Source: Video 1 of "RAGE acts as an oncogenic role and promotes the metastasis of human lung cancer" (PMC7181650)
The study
The authors made stable clones of the human lung adenocarcinoma line A549 that overexpress RAGE (receptor for advanced glycation end-products), and compared their growth, movement and behaviour in mice with those of the parental cells.

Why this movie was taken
It is the parental (not RAGE-overexpressing) A549 control in a wound healing assay; a companion movie shows a RAGE-overexpressing clone. Cells were grown in a silicone culture insert on an ibidi µ-slide; removing the insert left a nominal 500 µm cell-free gap, with no scratching. Cells were kept in serum-free medium for 24 h, and one fixed position was imaged every 15 min on a confocal microscope. Single greyscale panel, with no fluorescent marker described; cell sheets lie left and right of the gap. The printed clock reads about 2 h 15 min in the first usable frame and 13 h 30 min in the last. No scale bar.

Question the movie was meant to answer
How do parental A549 cells at the borders of a cell-free gap behave over time, and does the gap change?

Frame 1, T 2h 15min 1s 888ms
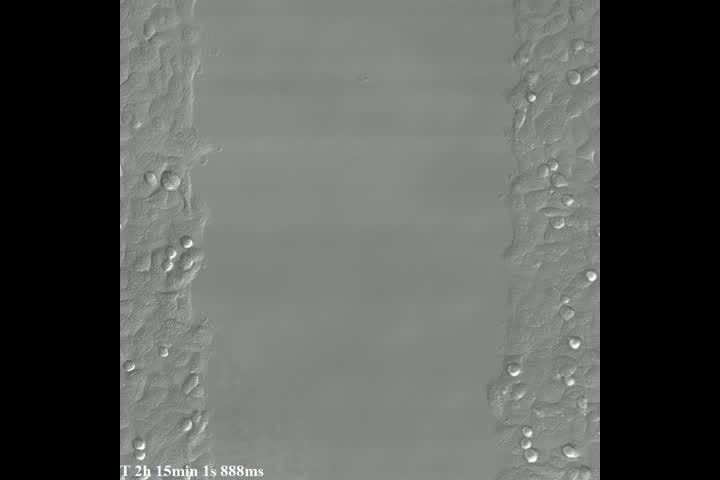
Two sheets of A549 cells, an adenocarcinoma line with features of alveolar type II epithelium, face a strip of bare substrate and are at an early stage of responding to it. Cells inside each sheet are hemmed in by neighbours, while border cells have one free side. In other epithelia, that asymmetry lets Rac and Arp2/3-driven actin push out lamellipodia, new integrin adhesions grip the substrate, and myosin pulls the body forward, with cell-cell junctions passing the pull to followers. Lifting an insert opens space without deliberately wounding cells, so the main cue is probably the free edge itself. Serum-free medium removes serum growth factors and should limit proliferation, though it need not stop division. These parental cells set the baseline against which added RAGE is judged.

At 2 h 15 min the sheets are nearly confluent and the gap holds no spread cells. Both borders still largely follow the straight line left by the insert, but a few border cells extend low, thin margins into the gap, most clearly a broad, flat bulge low on the right-hand sheet. The relief contrast could miss the thinnest lamellae. Scattered rounded cells, some paired, may be dividing, poorly attached or dying; one frame cannot separate these.

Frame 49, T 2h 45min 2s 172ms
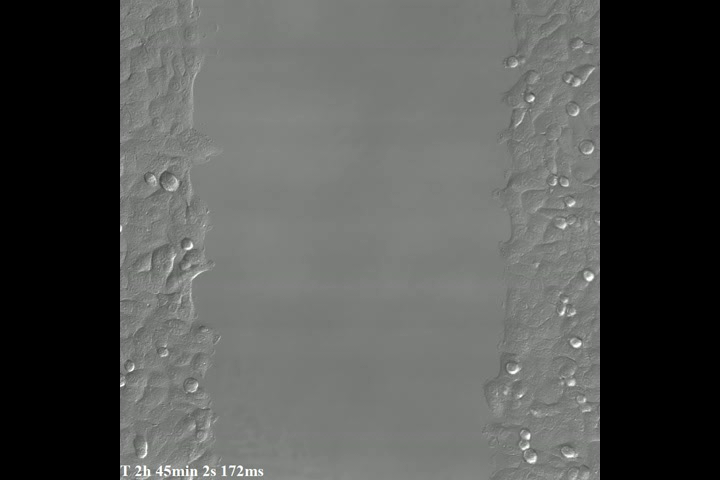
Border cells on both sides are now actively protruding, while cells within the sheets are dividing. Short, ruffled margins and points push into the gap, including a tapering cell about midway down the left border, and the right border bows inward between its advancing points. This unevenness suggests that a few cells build lamellipodia and grip first, while actomyosin tension probably holds the edge taut between them. Advance is less than about a cell width, so the gap remains wide open.

The earlier uncertainty about rounded cells partly resolves. Inside the right sheet, at least three large round cells each become a touching pair between 2 h 30 min and 2 h 45 min, as expected for cytokinesis. Others newly round up, probably entering mitosis, while a rounded pair in the left sheet flattens, consistent with daughters respreading. Serum-free medium has therefore not stopped division, so proliferation could contribute to any closure. Several small, bright round cells barely change and may be loosely attached or dying.

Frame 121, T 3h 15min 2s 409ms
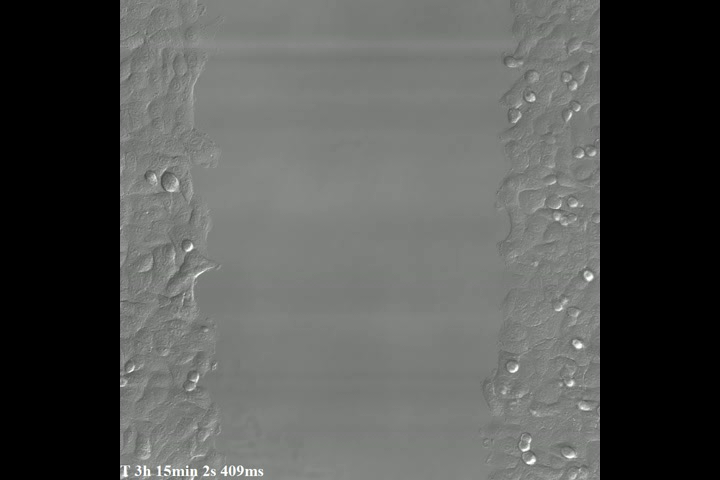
Border cells are still probing the open substrate more than crossing it, and the gap has barely narrowed. On the left, the upper protrusion loses its pointed tip: the tip thickens at 3 h, then gives way to a blunt, broad margin by 3 h 15 min. A lamella that grips poorly probably ruffles and folds back before spreading again. The tapering cell below it instead keeps its point, edges slightly forward and broadens behind it, suggesting firmer adhesion. Its taut, concave flank fits actomyosin tension.

Division continues within both sheets. Two large round cells in the right sheet and one near the left border become touching pairs, while earlier daughters in the right sheet flatten back into the layer. Mitotic rounding temporarily loosens a cell's grip, so division can also interrupt crawling: at the upper right border, one tapered cell rounds up, probably entering mitosis, while a round neighbour flattens. The large oval cell in the left sheet has not divided, so not every rounded cell is completing mitosis promptly.

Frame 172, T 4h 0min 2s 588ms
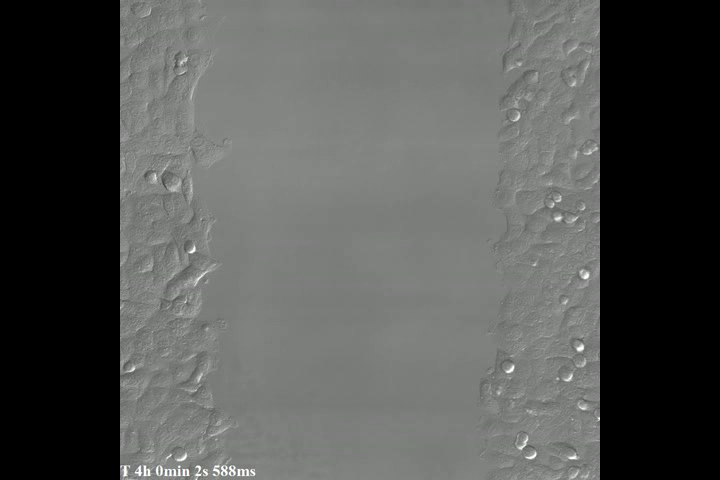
Border cells' local gains now add up to a slow advance of both sheets, leaving the gap about 6% narrower than at 2 h 15 min. On the left, the upper border cell has rebuilt its blunt front into a longer extension with a thick, curled tip, suggesting renewed actin protrusion that ruffles where it grips weakly. The tapering cell below holds its point without moving forward, while the notch beneath it partly fills, probably as a neighbour spreads. A new pointed margin emerges near the bottom of the left border.

The mitotic cycle of rounding and respreading continues. A cell near the upper left border rounds up by 3 h 30 min and looks constricted and ruffled by 4 h, probably in cytokinesis. In the right sheet, a large round cell becomes a touching pair between 3 h 45 min and 4 h, while several earlier pairs flatten. At the upper right border, a rounded cell spreads out again as another becomes spherical, so individual cells gain and lose grip while the edge as a whole creeps forward. The large oval cell in the left sheet remains undivided.

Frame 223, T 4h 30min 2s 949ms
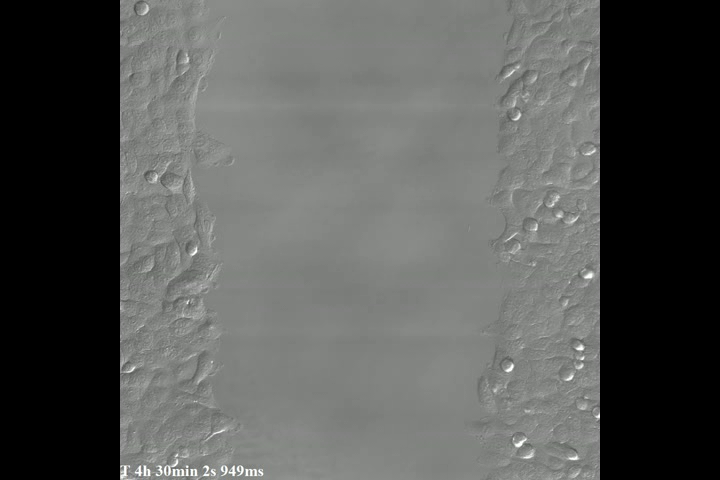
Border cells are now redistributing their protrusive activity along the free edge while the sheets keep creeping in, the left border a little more than the right. On the left, the upper extension loses its curled tip by 4 h 15 min and forms a new thickened corner lower on the same front by 4 h 30 min, as expected if actin assembly and ruffling shift along one lamella. The tapering cell below trades its long-held point for a broad, streaked fan, so its front was less fixed than I suggested. On the right, thin margins reach out near the bottom and at mid-height.

Division continues: the constricted cell near the upper left border becomes a pair by 4 h 15 min, then flattens. Cells at the upper left and just behind the right border round up, probably entering mitosis. The large oval cell flattens without dividing, making a prolonged mitosis less likely. An object in mid-gap at 4 h 15 min is gone by 4 h 30 min, so it probably drifted through rather than crawled.

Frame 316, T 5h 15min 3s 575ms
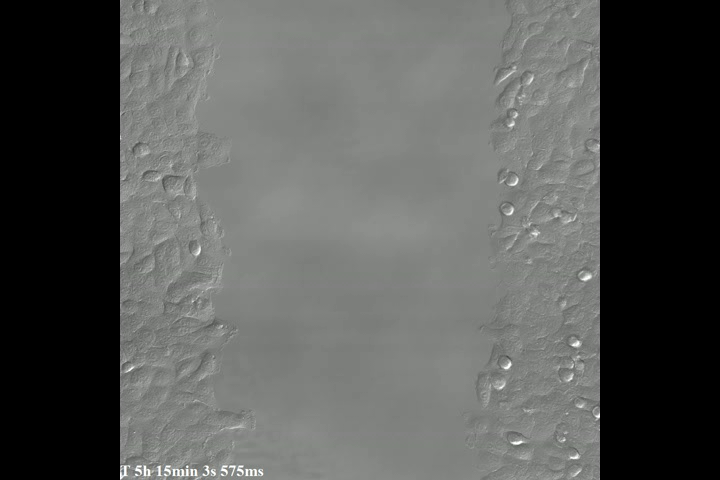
Division and forward crawling now compete most visibly at the right border, where two neighbouring flat border cells round up at mid-height, one by 4 h 45 min and fully spherical by 5 h, the other between 4 h 45 min and 5 h. They are probably entering mitosis. In other cells, mitotic entry dismantles most adhesions (PMC9106588) while cortical actomyosin and internal pressure round the body (PMC4696517). The thin margin I noted there belonged to the first cell and has now been withdrawn.

Two earlier guesses hold up: the rounded cells at the upper left and behind the upper right border become pairs by 4 h 45 min. The left pair flattens by 5 h 15 min, while the right pair stays round. A longer-lived round cell in the right sheet turns irregular by 5 h 15 min, which could be division, respreading or blebbing.

On the left, the lowest border cell pushes its tip into a longer, blunt-ended finger, and another point emerges above it. The upper front loses its thickened corner without advancing, yet both borders have moved in on average, and the gap is about a tenth narrower than at 2 h 15 min.

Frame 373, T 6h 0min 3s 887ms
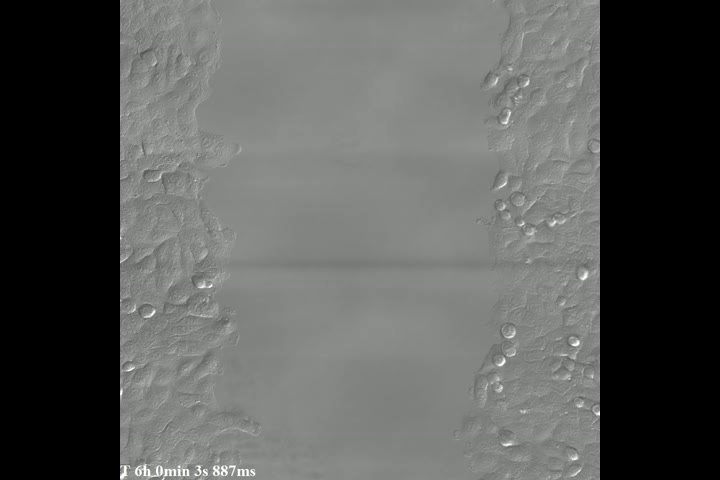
Division at the free edge is now completing as well as starting, so front cells lose their grip and some regain it within the hour. At mid-height on the right border, the lower rounded cell splits into a touching pair by 5 h 30 min, supporting the mitosis reading. The upper one, lobed at 5 h 30 min, gives way by 6 h to a pointed cell beside a flatter neighbour, probably daughters re-adhering. Lower on that border, a flat cell retracts its thin margin, keeping a blunt stub as its body rounds at 5 h 30 min, and is spherical by 5 h 45 min. It is probably entering mitosis, and a neighbour rounds by 6 h.

In the left sheet, a round cell constricts at 5 h 45 min and flattens by 6 h, while others round up.

Crawling gains stay small: the lowest left finger bends and lengthens slightly, a new rounded lobe leads the upper left front, and a thin process extends from the right border. The gap remains wide open.

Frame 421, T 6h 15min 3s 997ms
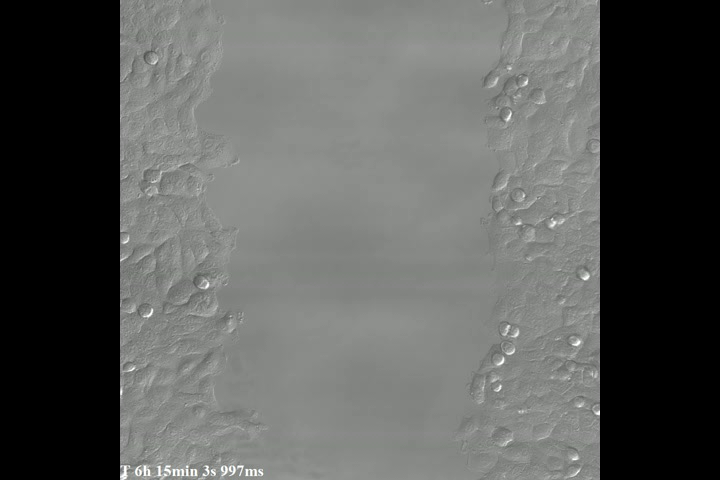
Daughter cells are re-adhering at the right border as another border cell divides, so the free edge keeps exchanging spread cells for rounded ones. The pair at mid-height flattens against the edge within this interval, supporting the view that mitosis interrupts grip only briefly. Lower on the same border, a large sphere becomes a touching pair, consistent with cytokinesis, while the round cell just behind the mid-height pair stays spherical.

In the left sheet, a polygonal cell near the top rounds up, probably entering mitosis. A two-lobed cell near the border becomes one compact sphere, which suggests bleb retraction or rounding more than division. Deeper in, an angular cell is replaced by a rounded pair with one ruffled member, either a quick division or a neighbour rounding beside it.

Left border cells keep reshaping their fronts: the upper lobe becomes a lower, sharper tip, a rounded bulge below turns angular, and the lowest finger thins and extends slightly. The right border's thin process shortens. The gap narrows by under 1% in this quarter hour, in step with a slow, steady advance that has now closed about 13% of it.

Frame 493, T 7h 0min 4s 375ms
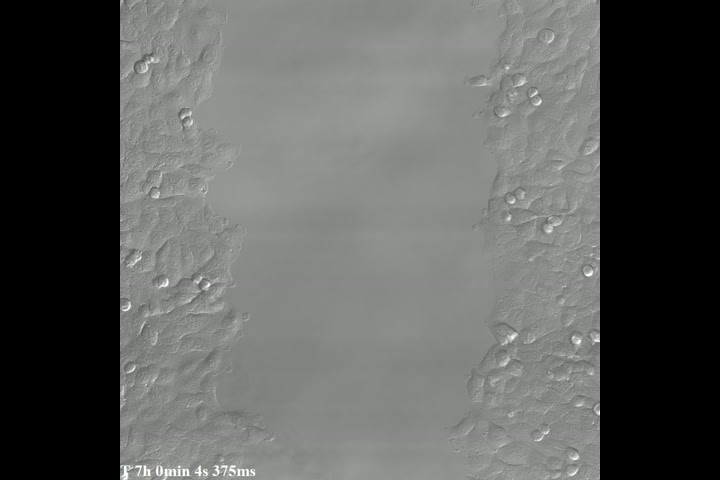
Division is now running quickly through both sheets, while border cells gain a little ground. Near the upper left border, a spread cell pulls in by 6 h 30 min, becomes a sphere by 6 h 45 min and is a touching pair by 7 h. Deeper in the left sheet, a sphere blebs, forms a pair by 6 h 45 min and flattens by 7 h; cortical blebbing is common during cytokinesis. The compact sphere I read as probably not dividing splits by 6 h 30 min, so its rounding was mitotic. The round cell behind the mid-height right border also becomes a pair.

At the lower right border, the earlier pair gives way to an angular, spreading cell beside a flatter one, probably re-adhering daughters. At the upper right, a border cell elongates into the gap with a thin leading process, and another advances lower down. Left border cells broaden their lamellae slightly and the lowest finger edges forward, but these gains remain local and the gap stays wide open.

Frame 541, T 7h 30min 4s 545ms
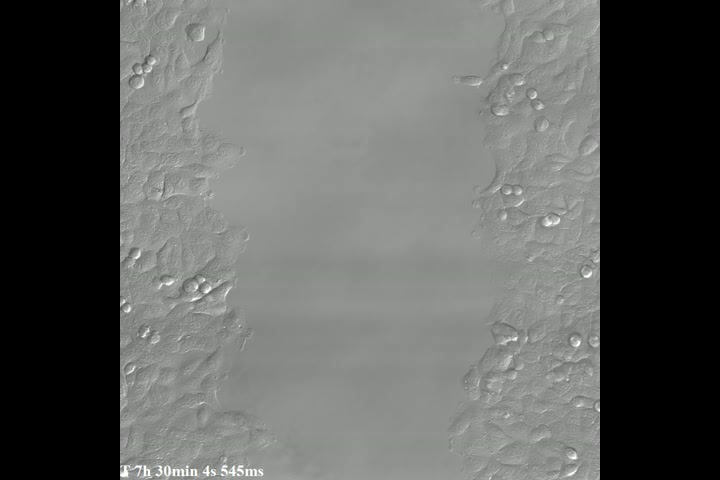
Cytokinesis and respreading continue at full pace while right border cells push small protrusions into the gap. In the right sheet, the large upper sphere carries a bar across its middle at 7 h, possibly aligned chromosomes, and is a pair by 7 h 15 min that then flattens. In the left sheet, an oval cell rounds by 7 h 15 min and is a blebbing pair by 7 h 30 min, while the pair near the upper left border respreads into an elongated cell. New rounding at the upper left and behind the upper right border probably marks further mitotic entry.

The elongated cell at the upper right moves its body and leading process forward, its rear drawn out toward the sheet, as expected if its front grips before its rear releases. Below it, another cell extends a pointed process, and a lower one broadens its margin. On the left, one border cell pulls taut and concave, suggesting actomyosin tension, and the lowest finger barely advances. The gap stays wide open.

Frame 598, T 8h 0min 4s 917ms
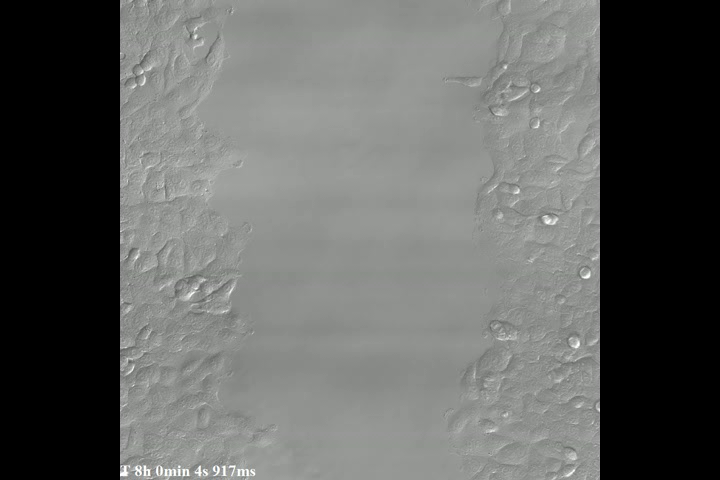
Respreading now outweighs rounding in both sheets: many recent daughters rebuild adhesions and rejoin the layer. In the left sheet, the blebbing pair flattens from 7 h 45 min, and the rounded cluster behind the taut border cell loses its spheres by 8 h. The upper right pair merges into a low, broad area by 7 h 45 min. Division continues, as a large sphere deeper in the upper left becomes a pair by 7 h 45 min.

The upper left cell I took for mitotic entry instead shrinks into an irregular, branched body by 8 h without a visible pair, so respreading or death is also possible. A compact cell at the lower right border turns lumpy, perhaps blebbing.

The elongated cell at the upper right stretches its leading process farther while its rear stays near the sheet, suggesting protrusion outpaces rear release. On the left, the upper lobe gives way to a lower tip and the lowest finger bends with little gain. The gap stays wide open.

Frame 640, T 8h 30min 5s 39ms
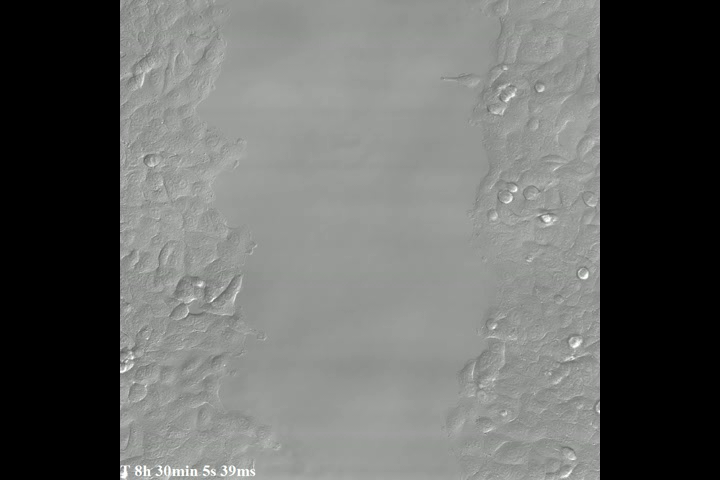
Rounding and division pick up again while border cells gain only slivers of ground. Behind the upper right border, an angular cell becomes a sphere by 8 h 15 min and is constricted and blebbed by 8 h 30 min, as expected for rapid mitotic entry followed by cytokinesis. At mid-height in the right sheet, two small round cells now touch where one elongated cell lay, probably daughters, and larger neighbours round up. In the left sheet, a cell near mid-height rounds by 8 h 15 min, and another does so lower down by 8 h 30 min.

Two doubtful cells look viable: the branched upper left cell merges into the flat layer, favouring respreading over death, and the lumpy lower right cell largely flattens by 8 h 15 min. Behind the taut left border cell, a neighbour contracts to an oval and a small opening appears, probably because it has loosened its grip.

Below that, a left border cell extends its narrow process slightly. The elongated right border cell barely advances, and the gap stays wide open.

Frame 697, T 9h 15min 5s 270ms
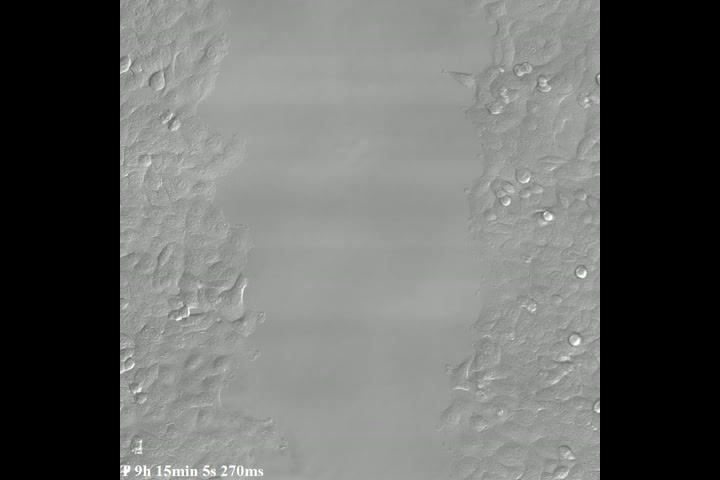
Division clusters in time within both sheets, while border cells rework their fronts and the edges keep moving in, the right one more than the left. At mid-height in the right sheet, a blebbing cell splits by 9 h, as expected for cytokinesis, and the larger of the two touching round cells also divides. Those two were therefore probably neighbours in mitosis at different stages, not the sisters I suggested. Another cell rounds up beside them while the daughters begin flattening. Behind the upper right border, the constricted cell separates and respreads as two neighbours become pairs by 9 h 15 min.

In the left sheet, a cell rounds and divides within 30 minutes. The oval neighbour behind the taut border cell becomes a pair by 9 h, and the opening beside it shrinks but persists, so mitotic rounding may have widened it without being its only cause.

The elongated right border cell withdraws its leading process by 8 h 45 min, then rebuilds a tapered front with little net gain, suggesting weak adhesion, while the sheet behind spreads up to its rear. A lower right border cell pushes a pointed margin forward. The gap is now about 22% narrower than at 2 h 15 min.

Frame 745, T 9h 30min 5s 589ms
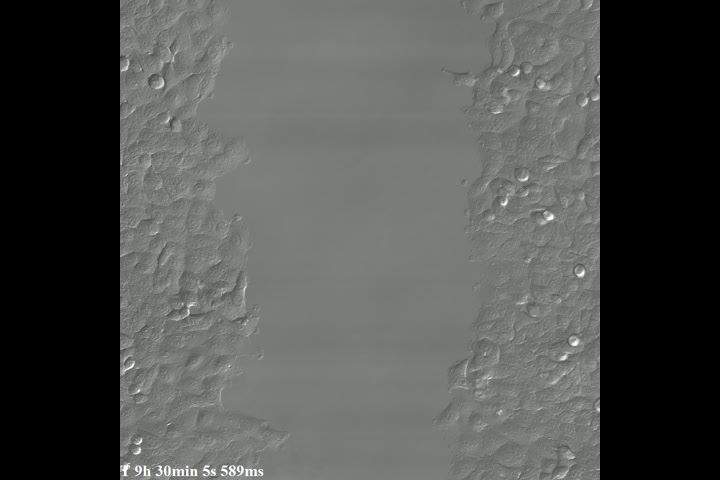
Cells at several stages of division overlap in both sheets while border cells mainly reshape their fronts. In the upper left sheet, a teardrop-shaped cell becomes a sphere, probably drawing in its last attachments as it enters mitosis, and the pair just below it flattens as the daughters regain grip. Near the bottom of that sheet, an irregular, refractile cell becomes two small spheres, and deep in the upper right sheet a blebbing cell does the same; both fit cytokinesis. Behind the upper right border, one recent pair moves slightly apart, while in its neighbour one member stays round as the other flattens, so sisters need not respread in step.

The elongated right border cell narrows its leading process and squares up its body without its tip advancing, suggesting tension without secure forward grip. Small ruffles appear along the left edge, where the lowest finger seems longer and broader, although sharper contrast in this frame may exaggerate that gain. The gap stays wide open.

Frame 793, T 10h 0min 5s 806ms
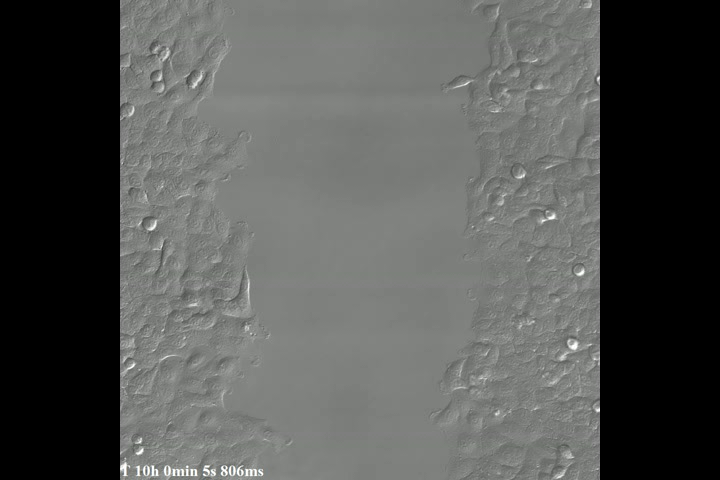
Mitosis peaks locally in the upper left sheet while earlier daughters elsewhere regain their grip, so division adds cells as the sheets spread, although the images do not show which grows faster. The teardrop-derived sphere is a touching pair by 9 h 45 min, confirming its mitotic rounding, and an angular neighbour above rounds and becomes a pair by 10 h. Nearer the border, another cell is spherical at 9 h 45 min and elongated and lumpy by 10 h, suggesting anaphase or cytokinesis. A further sphere appears near mid-height. Behind the taut left border cell, the small opening in the sheet closes by 10 h as neighbours spread over it. Behind the upper right border, recent pairs largely flatten by 10 h.

In the lower right sheet, a cell rounds by 9 h 45 min and is heavily blebbed at 10 h; cytokinesis or apoptosis could explain it.

The elongated right border cell shortens, then narrows into a spindle without clear advance, consistent with contraction against weak adhesion. The taut left border cell sharpens its edge as small ruffles reach out just below it, and two lower right border cells push their margins forward slightly. About a quarter of the gap has now closed.

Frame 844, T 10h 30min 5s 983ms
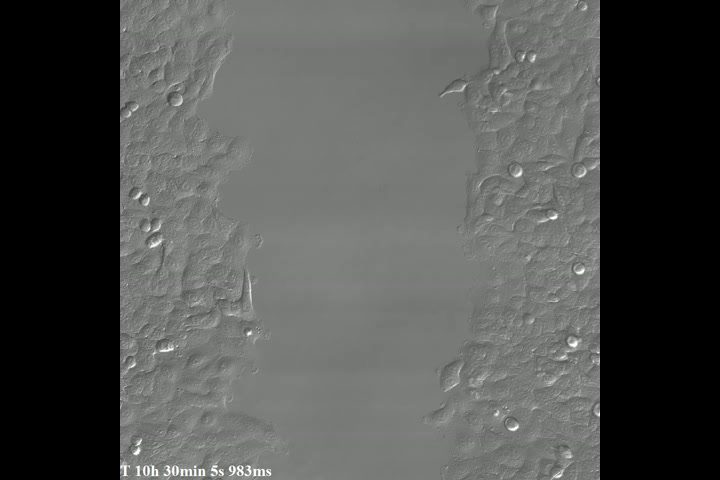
Mitotic entry and exit are now fast and locally clustered in the left sheet. Near mid-height, the sphere splits by 10 h 15 min, an angular neighbour above rounds and becomes a pair within the half hour, and another below rounds and then turns elongated and lumpy, probably dividing. The upper left pairs flatten, while an oval cell beside them becomes spherical by 10 h 30 min. The lumpy cell near the border gives two respreading bodies, supporting cytokinesis.

In the right sheet, a cell behind the upper border rounds and divides, and new spheres appear deeper in and low down. One sphere near mid-height stays undivided. The heavily blebbed cell resolves by 10 h 15 min into two adjoining bodies, one rounder than the other, and both flatten further by 10 h 30 min, which favours cytokinesis over apoptosis.

Border cells mainly remodel: the upper left front swaps its curled tip for a broad lamella, the elongated right cell broadens and redirects its point without real gain, and a lower right neighbour contracts into an angular body. One margin below it edges forward, but the gap stays wide open.

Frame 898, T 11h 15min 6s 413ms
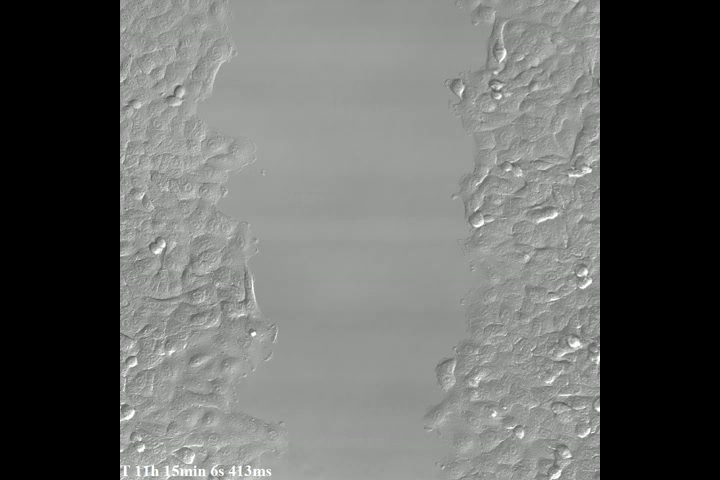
Many of the cells that rounded around 10 h 30 min are now dividing and respreading, often within 30 to 45 minutes. In the upper left sheet, a sphere elongates by 10 h 45 min and is a pair by 11 h, one daughter flattening by 11 h 15 min. Near mid-height, earlier pairs flatten and the lumpy cell resolves into a touching pair, supporting cytokinesis. In the right sheet, a sphere behind the border and another low down elongate by 10 h 45 min and split by 11 h. Deeper in, a sphere gains a round partner, either a sister or a rounding neighbour. Behind the upper right border, a cell rounds by 11 h and is a pair by 11 h 15 min, while another rounds at the mid-height edge, probably entering mitosis.

The elongated right border cell pulls in its point by 10 h 45 min and becomes compact with a small ruffled front, again suggesting weak grip. Below the taut left cell, border cells extend ruffled lamellae modestly forward. The gap stays wide open despite these divisions.

